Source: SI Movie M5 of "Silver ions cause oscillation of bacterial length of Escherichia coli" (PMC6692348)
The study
The authors treat live E. coli with silver ions (Ag+, 60 µM, as AgNO3), film individual cells by time-lapse microscopy, and measure cell shape and length over time. Untreated cells are the negative control.

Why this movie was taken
It is one of several single-cell crops from larger fields of Ag+-treated bacteria, used to measure one cell's length frame by frame. The strain is Keio JW1225 (Δhns) carrying a plasmid for H-NS fused to mEos3.2, but this is phase contrast, not fluorescence: the bacterium is dark on a grey background. Single panel. Cells were grown to OD600 about 0.3, given Ag+, and placed on a 1% agarose pad of growth medium with 60 µM Ag+, at room temperature with autofocus. Frames were acquired every 8 s, in experiments of about 12 h; the file seems to hold fewer distinct frames, so its real time step is unsure. No clock is printed. Camera pixels were 160 nm; the length of the black bar at top right is not stated.

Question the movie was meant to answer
Does the length of a single bacterium change during exposure to silver ions, and if so, how and when?

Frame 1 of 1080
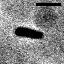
The subject is a single *E. coli* cell, a Gram-negative rod whose cytoplasm is enclosed by an inner membrane, a thin peptidoglycan wall and an outer membrane. Turgor presses the inner membrane against the wall. A growing rod inserts new wall along its sides, lengthens at nearly constant width, then constricts at midcell to divide. Its length therefore reports both wall synthesis and water balance. This strain lacks chromosomal *hns* and carries H-NS–mEos3.2 on a plasmid, but phase contrast cannot show that DNA-binding protein.

In other work, Ag+ binds protein thiols, disrupts respiration and makes the envelope leaky. Silver could thus slow or stop elongation, block division while growth continues, or shorten the cell if it loses water and solutes. Tracking one cell's length can help separate these outcomes.

At this first frame the cell is an intact rod, roughly three to four times longer than wide, and slightly narrower toward one pole. It is dark from pole to pole, so it still holds dense cytoplasm and has not lysed. No clear midcell constriction or retraction from a pole is visible, although saturated contrast could hide a septum or small periplasmic gap. Silver is already present, so this length is the movie's starting reference, not an untreated baseline; one frame cannot show whether the cell is growing.

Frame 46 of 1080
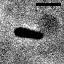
The cell nearly keeps its length over this interval: averaged over neighbouring frames it gains only about 2%, with no shortening. The gain is at the narrower pole. Over the same frames a blurred, out-of-focus dark body, perhaps debris or a cell at another depth, drifts close to that pole and darkens its surroundings, so the small gain is not secure evidence of growth. The rod stays evenly dark with no constriction, bulge or pale gap at a pole, so there is no sign of lysis, gross loss of cytoplasm or division. The wall and membranes are therefore still holding the dense rod together in silver.

What this near-steadiness means depends on the uncertain time step. At 8 s per frame, only about 6 min have passed, and even a healthy *E. coli* at room temperature would lengthen by just a few percent. If the file spans the full 12 h, about 30 min have passed, and so little growth would suggest that wall synthesis is already slowed, probably by Ag+ disturbing energy supply and thiol-containing enzymes.

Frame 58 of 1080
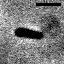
The cell still shows no resolved growth: it stays a dense, intact rod and may be very slightly shorter. Its pole-to-pole length is about 2–3% below that at frame 46, a difference comparable to the uncertainty in its blurred edges, and the trimmed look of its poles varies by about as much as the outline does between neighbouring frames. This could be the start of slight shrinkage from loss of water and solutes, but it does not yet establish shortening.

The interval is also short: about 1.6 min at 8 s per frame, or about 8 min if the file spans 12 h. Even an unhindered cell at room temperature would add little length in that time, so this stretch alone cannot show growth arrest. The cell shows no midcell constriction, bulge or pale zone, so there is still no visible sign of division, wall failure or gross loss of cytoplasm. Subtler membrane leakage would not be visible here.

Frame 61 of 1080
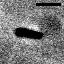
The cell still shows no resolved change in length: it remains a dense, intact rod, with its poles about as far apart as at frame 58, or 1–2% farther. The slight shortening raised at frame 58 has not progressed, which weakens the idea of continuing shrinkage from loss of water and solutes.

The small reshaping of both poles is no larger than the frame-to-frame flicker. A faint grey fringe now borders the broader pole. Cytoplasm pulling back from the wall could leave a paler zone there, but this one is too slight and too close to the background noise to count as retraction.

Only about 24 s have passed at 8 s per frame, or about 2 min if the file spans 12 h. Growing and arrested cells would look alike over that time, so the steadiness shows that the envelope has not failed suddenly, not that wall synthesis has stopped.

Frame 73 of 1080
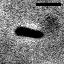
The cell again holds its length, with no resolved growth or shrinkage: its poles are as far apart as at frame 61, to within about 1%. The narrower pole now looks more tapered, but both poles alternate between blunt and pointed within a few frames, so this is edge noise rather than wall remodelling. The grey fringe at the broader pole also comes and goes, which weakens cytoplasmic retraction as its cause. The rod remains dense, with no constriction or bulge.

The steadiness since frame 1 says more than this short step. It now covers about 10 min at 8 s per frame, when a slow-growing cell at room temperature might add only about 5%, close to what the blurred edges could hide. If the file spans 12 h, it covers about 48 min, and a cell doubling every three hours would be about 20% longer. On that timescale, silver has probably already slowed or stopped elongation, without visible envelope failure.

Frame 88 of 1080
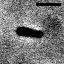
The cell may be starting to shorten, but the change is still at the edge of what can be resolved. Its length holds to within about 2% for most of this interval. It then ends about 3–4% shorter than at frame 73, mostly because the broader pole's dark edge sits slightly further in, with a faint grey fringe beyond it.

If this persists, the likeliest cause is lost turgor: silver-damaged membranes would let ions and water escape, and the stretched wall would relax. Cytoplasm pulling back from the wall at that pole is another possibility, but the fringe has come and gone before, so fluctuating edge contrast could explain both signs.

The cell is clearly not elongating, and it shows no constriction, bulge or general paling, so division and lysis remain unsupported. About 2 min have passed at 8 s per frame, or 10 min if the file spans 12 h. Either is long enough for water loss, whereas slowed wall synthesis alone would hold length steady, not reduce it.

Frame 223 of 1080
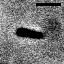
The cell stays short, then lengthens abruptly and partly shrinks back, so its length is changing reversibly without net growth. The shortening raised at frame 88 was real enough to persist: the rod keeps that length until about frame 150. It then gains about 6% within 10–25 frames, reads longest around frames 165–180, and slides back about 3–4% by frame 223, ending some 3% above frame 88 and close to its starting length.

Slow, lasting swings like these are not frame-to-frame noise. The rod's width changes by only 2–3%, and another treated cell from the same recording lengthens between about frames 75 and 115 while this one is short, so a lamp or focus change across the field does not explain them. Reversible changes in turgor, stretching and relaxing the wall, are a plausible cause, though the movie does not measure turgor.

About 30 min have passed since frame 1 at 8 s per frame, or 2.5 h if the file spans 12 h. A cell doubling every three hours would be roughly 12% or 75% longer, respectively, so silver has probably slowed or halted net wall expansion. The rod stays dense, without constriction or lysis. The grey zone beyond the narrower pole belongs to the out-of-focus body beside it and is not a retraction gap.

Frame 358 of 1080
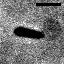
The cell now lengthens to its longest state so far and largely holds it. Its length rises by about 8% from frame 223, most of it within 10–15 frames around frame 245, stays high through about frame 330, and eases by about 2% by frame 358. Both poles move outward together, and the width rises by about 4%, so the rod enlarges more along its axis than across it. The dense body and pole edges move as a unit, without a stable gap at either pole.

This is hard to blame on focus or lamp changes, because another treated cell from the same recording shortens by more than 10% at the very moment this one lengthens. So rapid a gain is also unlike steady wall insertion at room temperature. Water entry stretching the elastic wall fits better, perhaps as solutes or turgor recover, though neither is measured here. In other work, removing turgor from growing *E. coli* shortened its wall by roughly a tenth (PMC8418109), so turgor changes can produce swings of this size.

Against frame 1 the net gain is about 8% after about 48 min at 8 s per frame, or 4 h if the file spans 12 h. A cell doubling every three hours would gain about 20% or 150%, so sustained growth is probably still strongly reduced. The rod remains unconstricted and dense, without visible lysis.

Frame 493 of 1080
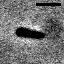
The cell stays long for most of this interval and then begins a resolved shortening. It dips by about 1% near frame 385, returns almost to its maximum around frame 440, and from about frame 465 loses length, ending about 4% below that peak at frame 493. Both poles draw inward and the width falls by about 3%, so the rod as a whole is getting smaller.

The loss weakens residual wall insertion as the cause of the earlier gain, because newly inserted peptidoglycan should not disappear so readily. An elastic wall relaxing as turgor falls fits better: ions or other solutes could be escaping through silver-damaged membranes, with water following, but the movie does not report this directly.

About 18 min have passed at 8 s per frame, or 1.5 h if the file spans 12 h; a cell doubling every three hours would lengthen about 7% or 40%. This one ends shorter than at frame 358, so lasting growth has probably stopped. The rod stays dense, without constriction or a clear polar gap, and whether it is alive cannot be told from this.

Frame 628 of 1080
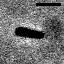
The cell finishes shortening, then regains part of the loss, still without net growth. The shrinkage seen at frame 493 continues to about frame 555, where the rod is about 3% shorter than at frame 493 and about 7% shorter than at its peak near frame 440. It recovers about 2–3% by around frame 600 and ends within 1–2% of its frame 493 length.

The fall took much longer than one frame, and water itself crosses the *E. coli* membrane within seconds after an osmotic shock (PMC3325977). If turgor is the cause, slow loss of solutes through damaged membranes probably sets the pace, and the partial recovery would mean that the cell regained some of them. This remains a guess, as no ion or turgor signal is recorded.

About 84 min have passed since frame 1 at 8 s per frame, or 7 h if the file spans 12 h. A cell doubling every three hours would be nearly 40% longer, or would already have divided, yet this one is close to its starting length. Silver has probably stopped net wall expansion, perhaps through lost energy supply or blocked wall-synthesis enzymes. The dense rod shows no constriction or lysis.

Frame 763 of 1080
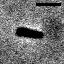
The cell lengthens slightly, then shortens clearly. It gains about 2% by frame 700 and then loses about 7%, most of it between frames 710 and 750, ending about 5% shorter than at frame 628. Both poles draw inward, the broader one by about twice as much, while the width falls only about 3%. The low length holds over many frames, so this is more than flicker.

An earlier loss of this size was partly reversed, so this looks like another swing and need not be the start of final collapse. Loss of ions and water through silver-damaged membranes could lower turgor and let the wall relax. Cytoplasm pulling away from the broader pole would also shorten the dark body; the edge there looks slightly softer, but no clear gap opens, so partial retraction is possible and not shown. Slowed wall synthesis alone could not shorten the cell.

The whole interval lasts about 18 min at 8 s per frame, or 1.5 h if the file spans 12 h, and the main loss takes about a third of it. The rod stays dense and unconstricted, so division and lysis remain unsupported.

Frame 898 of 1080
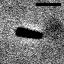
The cell lengthens and shortens once more, ending in its short state. Its length recovers by about 4% around frames 832–846, falls back by about frame 875, and stays there to frame 898, within about 1% of frame 763. This swing is nearly all at the broader pole, whose dark edge moves out and back while the narrower pole barely moves.

A one-sided change makes retraction and re-expansion of the cytoplasm at the broader pole worth considering; in other work, osmotically shrunken *E. coli* cytoplasm leaves the wall mostly at the poles (PMC3325977). No stable pale gap opens here, however, and the pole's outer edge moves with the dark body, so the whole envelope at that end may be relaxing and refilling.

The rod is now roughly 10% below its longest state. About 2 h have passed since frame 1 at 8 s per frame, or 10 h if the file spans 12 h. A cell doubling every three hours would be nearly 60% longer or would have divided several times. This one has done neither, and stays dense and unconstricted: growth has stopped without visible lysis.

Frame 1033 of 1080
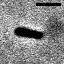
The cell holds its short state until about frame 955, then lengthens by about 4–5%, mostly between frames 965 and 990, and keeps that length to frame 1033. The broader pole again moves outward most, and the width rises by about 2%. The shortening of the previous intervals was therefore a lasting but reversible state, and not continuing shrinkage.

A gain this quick, from a short state back to about the starting length, is unlikely to be renewed wall growth. Regained turgor stretching the envelope, or cytoplasm filling the broader pole again, fits better. Active regain of solutes would need a cell with some energy and working membranes, so recovery would argue against complete membrane failure, but passive re-equilibration in a dead cell cannot be ruled out.

About 2.3 h have passed since frame 1 at 8 s per frame, or 11.5 h if the file spans 12 h. The rod is still dense and unconstricted, so its envelope outlasts its net growth, held in shape by its peptidoglycan.

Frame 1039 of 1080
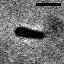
The cell stays arrested and intact, with no real change in length. The main body of the rod is within about 2–3% of its frame 1033 length, and both poles sit slightly displaced in the same direction, which fits a small shift of the whole cell better than growth. A thin dark point now extends from the narrower pole. A similar point appeared on the other side of that pole at frame 1035 and was gone at frame 1036, so it is not new wall, a membrane bleb or escaping cytoplasm; noise in the darker background beside that pole probably joins the outline there. Counting it would falsely add several percent to the length.

Only about 48 s have passed at 8 s per frame, or 4 min if the file spans 12 h, too short to test for slow growth. The dense, unconstricted rod does show that silver has not caused sudden visible lysis here.

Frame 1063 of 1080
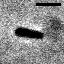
The cell remains intact and shortens by about 3–4%. It reads slightly long from frame 1043 to 1049, then drops around frame 1050 and ends close to its starting length. The drop comes before the surroundings brighten at frames 1061–1063, so the brightening does not cause it, although it probably trims the rod's flanks and makes it look slimmer at the last frame. As another small step within the range the cell has already covered, it fits a modest loss of turgor or slight edge fluctuation, and is too brief to separate the two. The thin point at the narrower pole is gone by frame 1041 and that pole is blunt again by frame 1055, which supports the earlier reading that it was noise and not a bleb or leaking cytoplasm.

About 3 min have passed at 8 s per frame, or 16 min if the file spans 12 h. A cell doubling every three hours would gain about 1% or 6%, so only the longer timescale would make this interval informative about arrest. The rod stays dense and unconstricted, which fits an envelope still mechanically sound after growth has stopped, though it does not show that the cell is alive.

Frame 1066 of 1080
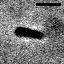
The cell remains growth-arrested and intact, with no resolved change in length: its poles are as far apart as at frame 1063, to within about 2%. The rod looks slightly fuller again, and most of that change is already present at frame 1064. This supports the reading that the slimmer outline at frame 1063 came from edge contrast, not falling turgor. Wall growth would not widen the rod in a single frame step. Rapid water uptake could in principle, but the difference is no larger than earlier flicker. The reshaped corners at both poles fall within the same noise.

Only about 24 s have passed at 8 s per frame, or 2 min if the file spans 12 h, too short to test for growth. The cell stays dense, without constriction, bulge or a clear polar gap, so its wall still holds its shape and no visible lysis has begun.

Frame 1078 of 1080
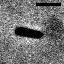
The cell remains without net growth and intact to nearly the end of the movie: its poles are as far apart as at frame 1066, to within about 2–3%. The narrower pole turns from blunt to pointed, but it is blunt again at frame 1072 in between, so this is edge noise and not wall remodelling.

About 96 s have passed at 8 s per frame, or 8 min if the file spans 12 h, too short to test growth. The whole record is more telling: over 2.4 h or 12 h, a cell doubling every three hours would be about 75% longer or have divided repeatedly. This one swings reversibly through about 11–12% of its length, from its shortest to its longest state, and ends within about 2% of where it began. Silver therefore probably stopped net wall expansion before or soon after filming began, while the turgor stretching the wall may have kept changing. The peptidoglycan wall still holds the rod's shape, without visible lysis, but viability and membrane leakage remain unknown.

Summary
A growing *E. coli* rod inserts new peptidoglycan along its sides, while turgor keeps the envelope stretched. Its length therefore reports wall growth and, over shorter times, water balance. In other work, silver binds thiols, disrupts respiration and makes membranes leaky, so it can affect both.

Here the cell stays dense and unconstricted from frame 1 to 1078. That is about 2.4 h at 8 s per frame, or 12 h if the file spans the experiment. Its length repeatedly rises and falls instead of growing steadily. It is short from about frame 90 to 150 (12–20 min, or 1–1.7 h), lengthens by about 6% near frames 165–180, and falls back by frame 223. It rises about 8% around frame 245 (33 min or 2.7 h) and stays long until about frame 465. It shrinks by 7% to frame 555, recovers to a smaller peak near 700, and is short at about 755–815. After a brief recovery near 840 it is short again at 870–955, then returns close to its starting length. Silver has probably stopped net wall expansion, while the existing wall stretches and relaxes and still holds the rod's shape.

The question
Yes: the cell's length changes during silver exposure, but reversibly and without sustained growth. Between its shortest and longest states the swing is about 11–12%, roughly 0.5 µm if the crop kept the camera's pixel size. The main steps take about 6–35 frames each, and the states between them can last from about 15 to over 200 frames. Peaks come at uneven spacings of about 120–260 frames, with no regular period.

These swings are much larger and slower than the frame-to-frame noise. Width changes only 5–6% overall, less than an edge-contrast change would need. Other treated cells from the same recording swing by about 8–16% at different times, sometimes in the opposite direction, so a change of lamp or focus across the field is not the cause. A rod tilting out of the focal plane would need nearly 30° to look this much shorter, which is unlikely on a pad. Two shorter movies from the study, presumably untreated controls, show cells lengthening without reversal by about 15% and 28%. The time step stays uncertain, and one treated cell filmed after silver was added cannot show when the effect began.

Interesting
1. The cell swells and shrinks lengthwise without net growth. Loss and partial recovery of ions through silver-damaged membranes could make turgor fall and rise. In other work, removing turgor changes *E. coli* wall length by about 10% (PMC8418109), close to the range here, so the swings may cover much of the available elastic stretch. I am fairly confident that length changes, but confidence in turgor as the cause is low to moderate. A membrane dye and a membrane-potential or potassium reporter, followed with length in treated, fixed and untreated cells, would test it.

2. Neighbouring treated cells change length out of step. The driver is therefore probably within each cell, such as its own leak, pumps or energy state, and not a shared change in the pad. Water crosses the envelope in seconds after osmotic shock (PMC3325977), so the slower steps here suggest solute movement sets the pace. Confidence is moderate for the asynchrony and low for the mechanism. Pulsing osmolarity or washing out silver would separate shared from cell-specific drivers.

3. Some swings come from both poles (223–358, 358–493), others mostly from the broader pole (frames 73–88, 763–898, 898–1033). Cytoplasm could retract and refill at that end, as in plasmolysis, or the poles could differ in wall stiffness. Confidence is low, because no stable gap appears. Cytoplasmic and outer-membrane labels imaged together would show whether the two separate.

